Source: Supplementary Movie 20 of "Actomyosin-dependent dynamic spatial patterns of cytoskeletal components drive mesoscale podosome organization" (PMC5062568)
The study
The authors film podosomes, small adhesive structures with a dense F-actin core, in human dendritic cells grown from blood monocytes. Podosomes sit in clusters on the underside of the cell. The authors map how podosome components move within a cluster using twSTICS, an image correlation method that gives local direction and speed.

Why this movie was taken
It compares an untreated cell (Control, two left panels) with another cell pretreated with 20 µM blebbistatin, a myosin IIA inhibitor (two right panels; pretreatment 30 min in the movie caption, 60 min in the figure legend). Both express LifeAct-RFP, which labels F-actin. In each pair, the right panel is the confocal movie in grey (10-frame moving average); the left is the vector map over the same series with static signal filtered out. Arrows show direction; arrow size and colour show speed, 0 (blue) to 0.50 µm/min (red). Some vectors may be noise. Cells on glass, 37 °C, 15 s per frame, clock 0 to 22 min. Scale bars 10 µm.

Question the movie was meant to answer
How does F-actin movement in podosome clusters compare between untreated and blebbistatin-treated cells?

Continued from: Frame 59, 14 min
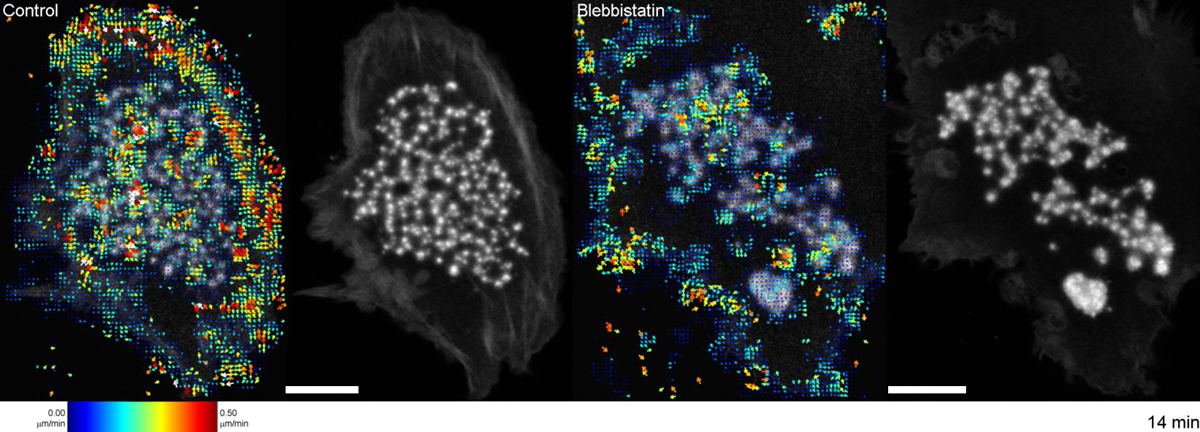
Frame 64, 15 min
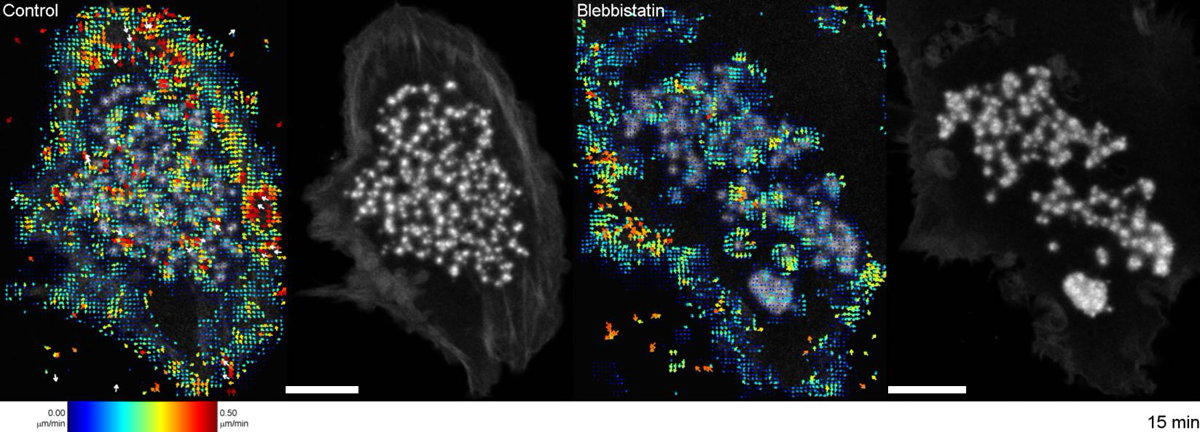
The treated cell's isolated podosomes change their actin without travelling. The small core beside the lowest clump, which had dwindled to a faint dot, recovers by about half inside a ring of intermediate vectors with a slow centre. It stays put, so the ring most likely reports a core growing in place, which shows that regrowth does not need full myosin activity. Its larger neighbour loses a little more F-actin and then steadies as the fast vectors over it ease to intermediate, so that flare marked partial shrinkage, not loss. The upper clump loses most of its faster spots, while a few build at the middle group's sparse edge. Margin flow strengthens along the side and lower corner, partly pointing inward, probably as polymerisation-driven ruffling shifts there.

In the control cell, the band along the bundles breaks up, leaving a compact top-speed patch midway, while the upper margin recovers. Among the cores, the compact patches split into scattered spots but fast movement stays common. Most cores keep their places, while the small ones left inside the upper gap dim, so brief imbalances between core growth and actomyosin pull run alongside slow loss.

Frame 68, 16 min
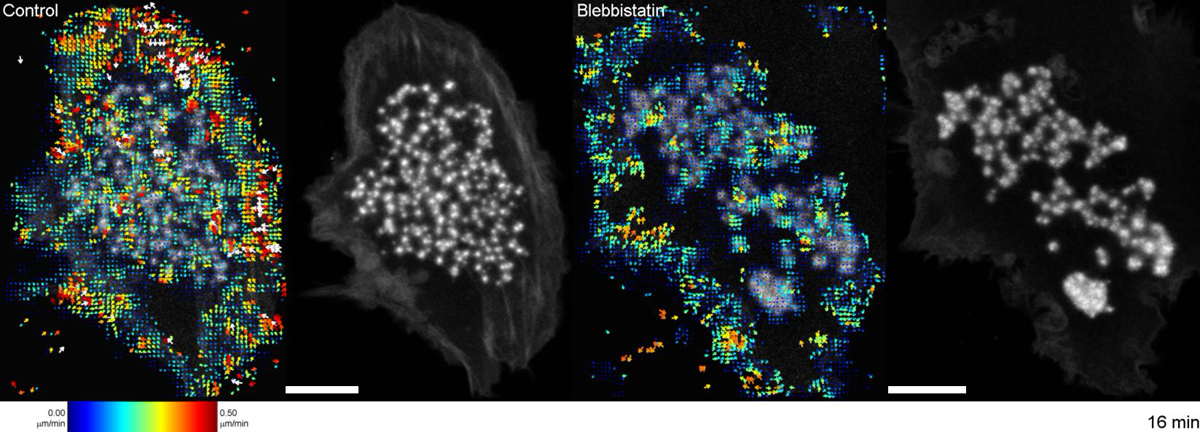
The control cell drives actin hardest at its edge again while its podosome network calms somewhat. Flow along the upper margin climbs steadily to the top of the scale, and the compact patch midway along the bundles lengthens into a fast stretch. A smaller patch also builds at the edge below the tapered side. Bundle contraction and edge polymerisation could both contribute. Most cores keep their places under scattered fast spots, but the upper gap toward the bundles is now nearly empty of the small cores it still held, so the network is remodelling locally beside the fast edge.

In the treated cell, the ring of vectors around the small isolated core breaks up as that core stops brightening, leaving a small intermediate patch, and flow over its larger neighbour eases too. Both cores remain in place, which fits vectors that appear while core actin is changing and fade when it steadies. The outermost core of the thin chain dims steadily under mostly slow vectors, so gradual loss can escape the map. Spots at the middle group's sparse edge brighten and then partly ease. The lower margin below the lowest clump speeds up over several frames as the side margin weakens, consistent with polymerisation-driven ruffling moving along the edge.

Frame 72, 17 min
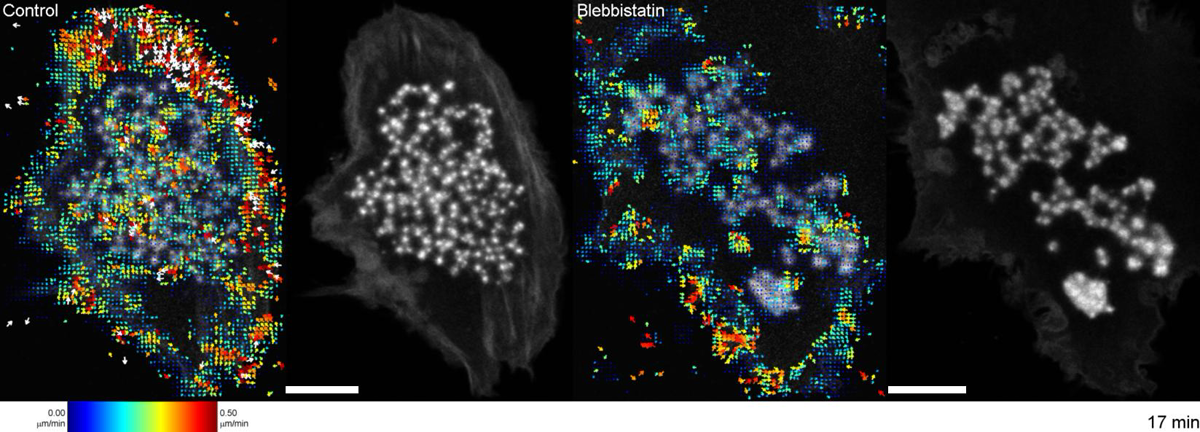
The control cell now draws actin inward most strongly along its upper margin. A broad band at the top of the scale builds there, pointing toward the cluster, and extends down the outer edge as the fast stretch midway along the bundles narrows and the patch below the taper weakens. This again resembles retrograde flow, with edge polymerisation and myosin pull as possible drivers. Among the cores, a compact central patch rises over a few frames and then eases, while intermediate movement spreads around it. The upper gap toward the bundles widens to about 4.5 µm, ringed by cores that persist, so fluctuation in the network goes with slow loss at particular sites.

In the treated cell, ruffle flow keeps shifting: the side margin slows while the lower margin and its tip rise toward 0.4–0.5 µm/min. Myosin-inhibited edges can therefore still move actin quickly, probably by polymerisation; in fibroblast lamellipodia, blebbistatin slows rearward movement only slightly (PMC5299216). Fast vectors rise over the small isolated core as it starts to dim again. The outermost core of the thin chain dwindles to a remnant under slow vectors. An intermediate patch builds where the middle group meets its dense end, but most cluster actin stays slow.

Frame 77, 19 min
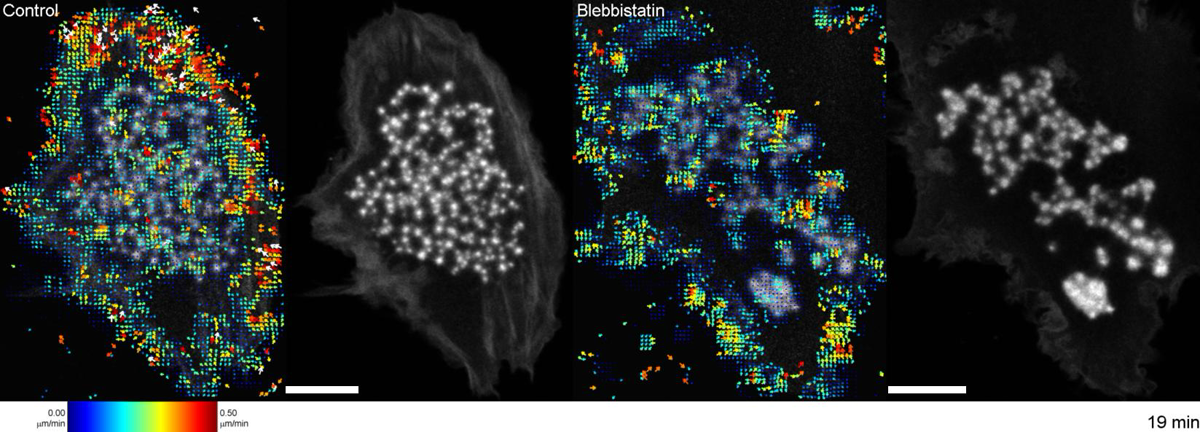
The control cell quiets in both its podosome network and its edge. The central and upper cores begin with scattered fast patches, and a fast stretch on the lower tapered side outlasts most of them before it weakens too, leaving mostly slow flow with isolated faster spots, the lowest level of movement so far. The surviving cores keep their places, so probably core growth and actomyosin pull have again come closer to balance. Inward flow along the upper margin loses its broad top-speed band and the outer edge slows to mostly intermediate, though a patch by the bundles stays fast. Both calming together need not mean coupling, since they have often varied separately.

In the treated cell, vectors over the small isolated core fade as it reaches another low point without vanishing. A ring of fast vectors forms around the core at the middle group's sparse tip, which loses about a third of its brightness, so that core is probably disassembling. The last remnant of the thin chain's outermost core goes. The patch at the dense end breaks up as fast spots build higher on that side of the group. Ruffling slows along the lower margin but rises to intermediate or fast flow beyond the tip, probably because polymerisation there shifts along the edge.

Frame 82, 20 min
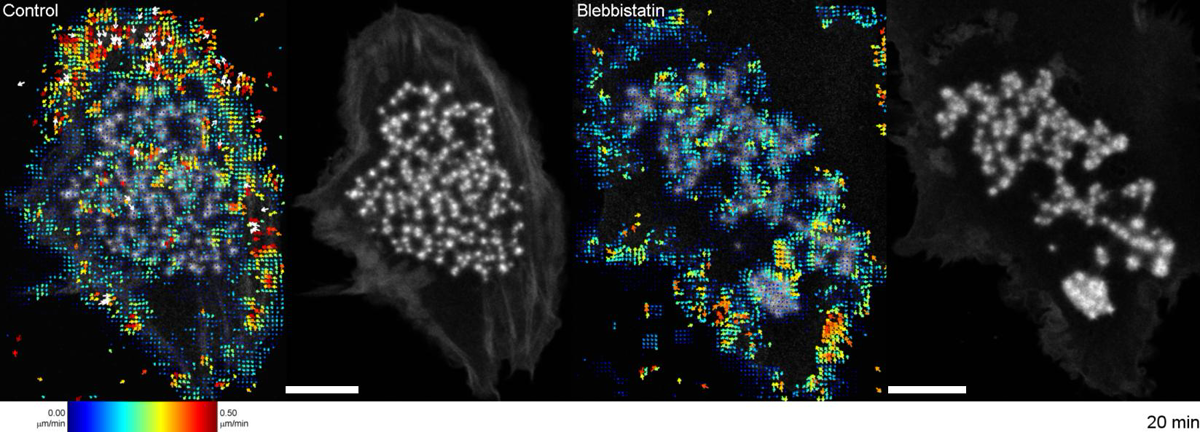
The treated cell dismantles one podosome and keeps remodelling others. Fast vectors persist as a small ring around the core at the middle group's sparse tip and fade within about a minute as that core almost disappears, so the ring most likely reports its disassembly. The patch in the middle group and the spot at the upper clump's outer tip also die away. Near the top of the middle group, cores brighten toward the upper clump, narrowing the gap between them. Over the larger isolated core beside the lowest clump, movement rises again while the core keeps most of its F-actin. Its smaller neighbour stays dim under slow vectors. Ruffle flow fades along the side margin but stays fast on the lower edges.

In the control cell, inward flow along the upper margin is again at the top of the scale and spreads toward the side away from the bundles. The network stays mostly slow apart from a short central flare, and its cores keep their spacing around the upper gap. Edge and podosomes have diverged again, which weakens the case for coupling when both calmed.

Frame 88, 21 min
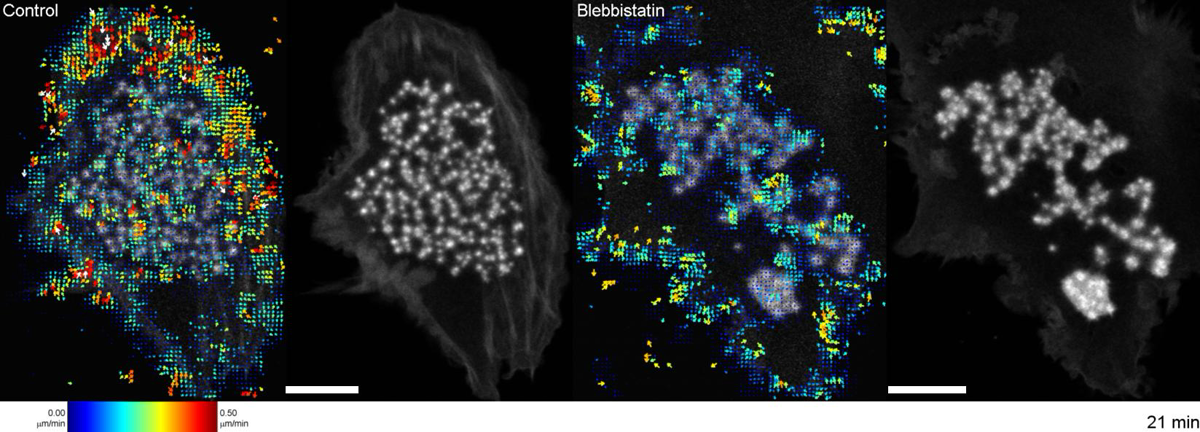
The treated cell joins two of its podosome groups with myosin inhibited. Cores brighten and fill in at the top of the middle group until a chain reaches the upper clump, while an intermediate patch with a few faster vectors builds in the adjoining part of the middle group. New or growing cores are the likeliest source, since nothing is seen travelling across the gap. The lowest clump also enlarges, to nearly 30 µm², under slow vectors, and a small core reappears near the sparse tip that had just emptied. The larger isolated core beside that clump looks slightly smaller as its fast vectors slow to intermediate, so it may be starting to shrink. Its tiny neighbour persists. Flow along the lower ruffled edges falls from near the top of the scale to patchy intermediate speeds, as if another polymerisation burst is ending.

The control cell keeps its upper margin active, but the broad top-speed band breaks into smaller pockets as intermediate-to-fast flow builds along the upper bundle side and a fast patch persists below the taper. Its podosomes show mostly slow movement with scattered spots, so the network again stays calm beside a moving edge.

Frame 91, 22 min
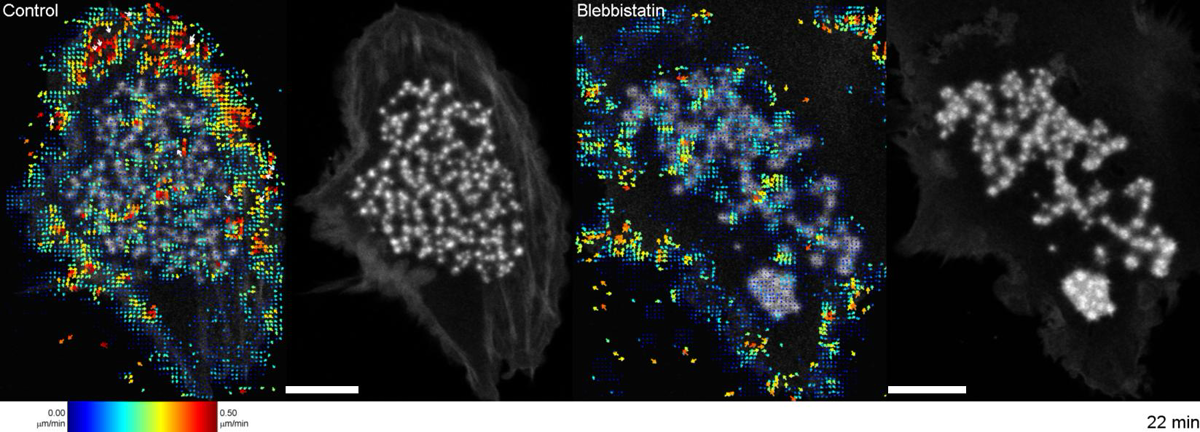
The control cell ends the movie moving actin in changing places around a podosome network that keeps most of its form. Flow along its upper margin regains pockets at the top of the scale and strengthens down the upper bundle side, while the patch below the taper eases. A few compact fast spots build in the centre and toward the bundles, but the cluster stays in a quiet phase and its cores remain separate around the upper gap.

In the treated cell, the chain between the upper and middle groups brightens further under slow vectors beside a fast patch in the middle group, so the two groups are now continuous. The larger isolated core beside the lowest clump loses about a sixth of its F-actin but persists under intermediate vectors, so its suspected disassembly stays unresolved. A narrow, faster patch builds in the lower part of the upper clump. Ruffle flow rises along the side end of the lower margin as it fades nearer the lowest clump.

Over 22 minutes, blebbistatin-treated podosomes mostly moved actin more slowly and in scattered spots, without abolishing it. This supports a myosin II contribution, with core growth and loss probably producing much of the remainder, but one cell per condition cannot establish it.

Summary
Dendritic-cell podosomes push with polymerising F-actin cores, while, from other work, dorsal filaments crosslinked by myosin IIA link neighbours (PMC6858452). In the control cell, local bursts of actin movement came and went: fast movement was commonest near 8 and 11–13 min and scarcer near 5 min and from 18 min on. Most cores stayed separate and near their places, but the cluster lost its lower tip, and a gap about 4 µm wide opened in its upper part between 5 and 10 min. Edge actin repeatedly moved fast, often inward, and largely independently of the cluster.

In the treated cell, clumped podosomes mostly moved actin slowly, in scattered spots, while ruffles stayed active. The cluster still remodelled. An outlying group of cores vanished by 7 min, the middle group's sparse arm lost half its F-actin by 8 min, and single cores disappeared near 8, 10 and 20 min. Meanwhile the middle group's dense end brightened between 5 and 11 min, the lowest clump more than doubled in area, and a chain joined the upper and middle groups by 22 min. A small isolated core shrank at 13 min, regrew by 16 min and shrank again. Fast spots often sat on fading cores, and rings of vectors surrounded one that faded and one that regrew.

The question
F-actin in the untreated cluster moves faster and over more sites. Vectors above 0.3 µm/min cover about 7% of the control cluster and 2% of the treated one, and the control is ahead throughout. The contrast is greatest near 12–13 min and smallest near 9 min. Off-scale arrows appear only in the control. Treated ruffles can reach 0.4–0.5 µm/min, but fast flow is rarer there than at the control edge. Movement is reduced, not abolished: in the treated cluster, vectors above 0.3 µm/min are no commoner than outside the cell, but those above 0.2 are about four times commoner. The movie answers partly. There is one cell per condition, the cells differ from the start, and vectors cannot separate transport from growth or shrinkage. Another untreated cell from this study falls in between, at about 4%. A later dendritic-cell study, with many vectors, also reports slower F-actin flow and weaker core oscillation after blebbistatin (PMC10202956). A causal role for myosin needs averages over many cells and before-and-after recordings.

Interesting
First, slow vectors did not mean a frozen cluster. At the scale of clumps, the treated cluster changed more than the control; at the scale of single cores, the control changed at least as much. Without tension, groups of cores may be poorly held together. I am fairly sure of the remodelling, less of the cause, because the other untreated cell lost nearly half its podosome area without drug. Track core births, deaths and spacing before, during and after washout, using a photostable inhibitor such as para-nitroblebbistatin (PMC4886532).

Second, the lowest treated clump grew from about 13 to 29 µm² and its cores packed tightly. New cores may form beside old ones, or existing cores may merge or gather. Growth is clear; its mechanism is not. Super-resolution imaging with photoconvertible actin, and partial Arp2/3 inhibition, could separate these.

Third, the control cell's lower bundles look longer and more distinct by 22 min, where fast flow at 12 min has slowed. Bundles may be maturing and anchoring there, although the static filter may hide stable ones. I have low to moderate confidence. Image myosin IIA and zyxin with LifeAct, and cut bundles by laser to measure recoil.

